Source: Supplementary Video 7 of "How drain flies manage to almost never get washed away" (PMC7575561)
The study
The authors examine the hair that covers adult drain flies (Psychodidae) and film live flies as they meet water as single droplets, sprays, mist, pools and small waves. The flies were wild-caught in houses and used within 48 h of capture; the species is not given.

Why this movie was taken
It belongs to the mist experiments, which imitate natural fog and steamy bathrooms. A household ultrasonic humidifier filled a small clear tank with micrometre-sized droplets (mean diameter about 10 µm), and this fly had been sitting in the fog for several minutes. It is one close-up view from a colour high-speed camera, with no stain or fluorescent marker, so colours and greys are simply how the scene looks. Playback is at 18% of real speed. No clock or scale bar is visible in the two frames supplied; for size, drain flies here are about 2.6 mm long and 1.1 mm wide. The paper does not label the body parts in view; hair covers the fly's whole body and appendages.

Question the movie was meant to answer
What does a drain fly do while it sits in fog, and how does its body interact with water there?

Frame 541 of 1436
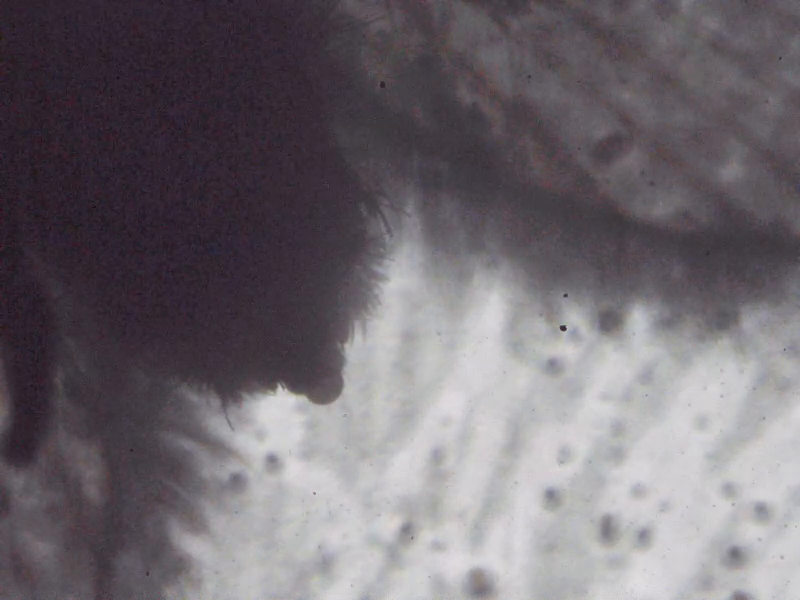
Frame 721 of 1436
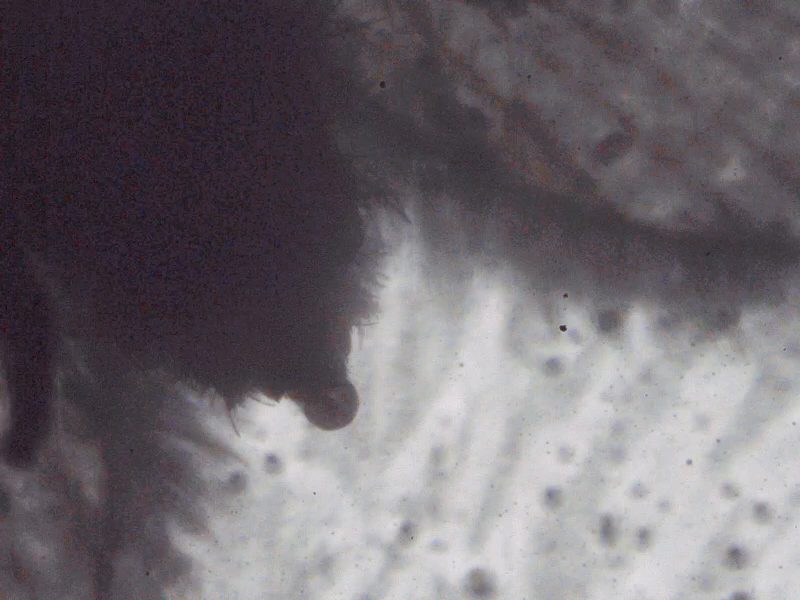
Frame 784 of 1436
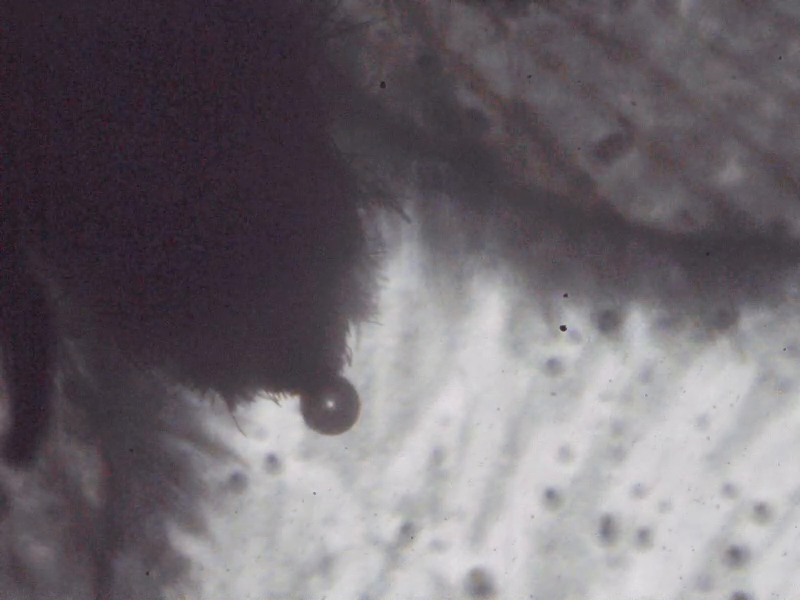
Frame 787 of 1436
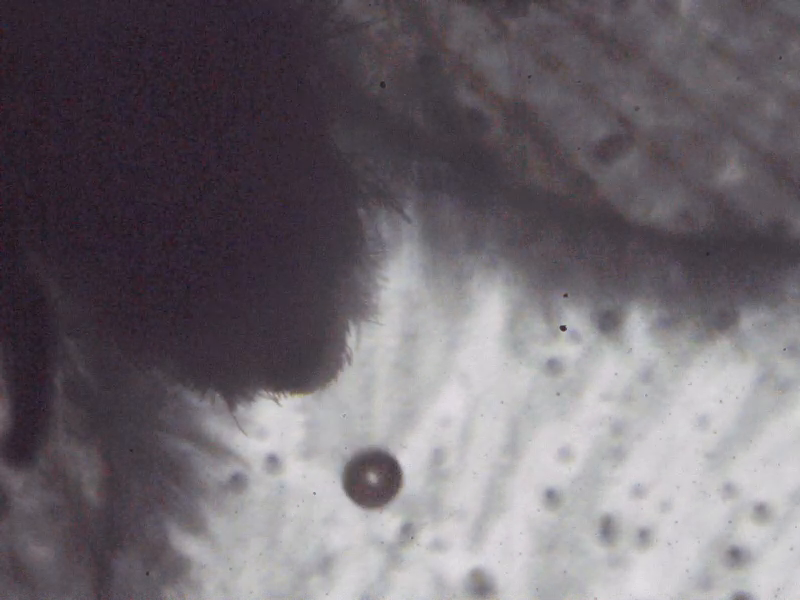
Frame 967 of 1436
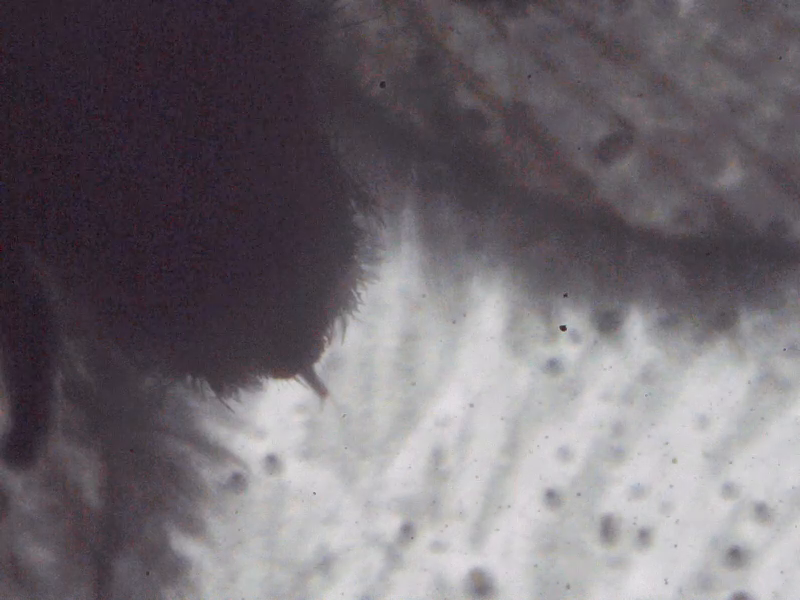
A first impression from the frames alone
The drop's displacement fits the published speed only if it detached within about one frame of 787, so the case for active ejection rests on frames not shown. Seen: the drop moves about 1.4 diameters between 784 and 787. With the authors' 0.2 mm diameter that is about 0.28 mm. Calculation: at 0.18 m/s this takes about 1.6 ms. Three frames last about 18 ms if playback is 30 frames per second, so averaged over the whole interval the speed is only about 0.016 m/s. A fall from rest over the same distance would take about 7-8 ms and also fits inside the interval. These two frames alone therefore do not separate a throw from a fall, although the slanted path argues against a pure fall if gravity points down the view. At 0.18 m/s the drop should move about 5 diameters per frame and be visible in only one or two frames.

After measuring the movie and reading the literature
Fog shows the urine drop was thrown
In the one filmed event, a drain fly's urine drop left along a straight line about 30 degrees off the direction in which fog droplets were settling, so it was thrown and did not simply fall, as the paper already states.

First, what cannot be tested: this is one drop from one fly (1 of 1 deposited events), the four file frames around release were not decoded, and no frame shows what drives the drop.

The first reader's measurement is right. The drop is attached in frame 784, free in 787 and gone by 790. It moves 84 pixels, 1.41 diameters or 0.29 mm. The time was not right: matching bulge size to the paper's 1200 ms panel gives about 3 ms per file frame, so the gap is about 9 ms, not 18. A fall takes 7.7 ms, so those two frames, by distance alone, do allow a fall.

The paper fills the gap. Figure 6b shows the drop attached at 1856 ms, free at 1858 and farther at 1860. Read at high zoom, the last step is 0.36 mm in 2 ms, 0.18 m/s, the published value; gravity could supply 0.06 mm at most.

One thing spoke against this. Measured from the attached position, the two steps reach 0.12 and 0.49 mm, close to 1:4, just as in a fall from rest. If the printed times were 2.5-fold too short, distance alone could not exclude a fall, and frame 787 lies midway between the two predictions. A test free of the clock was needed.

The fog gives one. Larger fog droplets settle faster, and across 3567 short tracks the larger specks move faster down the image, with no size effect sideways; shuffling the frames left a single track in all. Gravity therefore points down the image, within about 1 to 4 degrees and slightly to the left. The drop goes about 30 degrees to the right, in a straight line in both panel steps and in the movie. A fall from rest has no sideways part, and a fall with sideways drift would curve: it predicts 0.120 mm sideways at the second panel, against 0.065 measured. The fog's own drift, about 5 pixels sideways per kept frame, is far below the drop's 42.

So in this event the drop was launched, as the authors say. The exact 0.18 m/s still rests on their printed times. Muscle, gut pressure and surface tension remain open as causes; the drop's motion needs less than 1% of its surface energy. Sharpshooters are the nearest measured case, at 0.32 m/s with a flicking stylus (PMC9975225), and a review mentions pinching in small insects (PMC10942486). The other fog movie showed no such drop in the frames viewed. The reader's doubt was fair for the frames given, but text and figure already report the launch, so interest is low.

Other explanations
1. Fall from rest, with panel times wrong by about 2.5-fold: distances fit (see above), direction does not; about 2%.
2. Fall plus sideways drift or push at release: predicts a curved path; the path is straight; about 1%. Motion towards or away from the camera is not measured.
3. Fog air current: fog drifts only about 5 px sideways per kept frame against 42 px for the drop, and a 0.2 mm drop responds too slowly (about 0.13 s, inference); under 1%.
4. Dropped, blended or duplicated frames: no duplicates and no second drop image; extra frame differences occur at release, at 120-frame compression key frames and during body movement; about 1%.
5. Muscle or gut pressure versus surface-tension pinching or bulge recoil: both are launches; not separated here. Kinetic energy is about 8e-11 J against surface energy of about 1e-8 J.

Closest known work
PMC7575561 (opened): same event, speed and three-panel sequence. Left as new: only the explicit check against gravity from fog settling.
PMC9975225 (passages opened), sharpshooters: single urine drops thrown at 0.32 +/- 0.1 m/s by a stylus moving at 0.23 m/s, 22 ejections; differs in insect order, drop size and a tracked actuator.
PMC10942486 (passages opened), review of fluid ejections: surface-tension regime, droplet pinching in sharpshooter nymphs under study; my search of it returned no drain fly passage.
PMC9399930 (passages opened), sand flies of the same family: urine drops during feeding, no ejection speed in the passages read.
Other searches gave nothing closer.

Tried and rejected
Frames 785, 786, 788, 789: not decoded. Blur: 787 edges are 6.0 px along and 3.9 px across the path, against 3.0 and 4.0 px in attached 784; shows motion, but exposure is unknown. Drop at the edge in 790-796: not found. 30 fps clock: rejected. 90 fps clock: the spike panel would fall at frame 108, where no spike is out. Panel-matched interval of 2.8-3.0 ms carries about 5-pixel reading offsets (corrected against the 1856 panel). Using 787 to separate constant speed from acceleration: no power. My first draft leaned on printed times alone and missed the 1:4 spacing; direction was added for that reason. Tip-area signal mixes drop and bulge, so was not used as bulge speed.

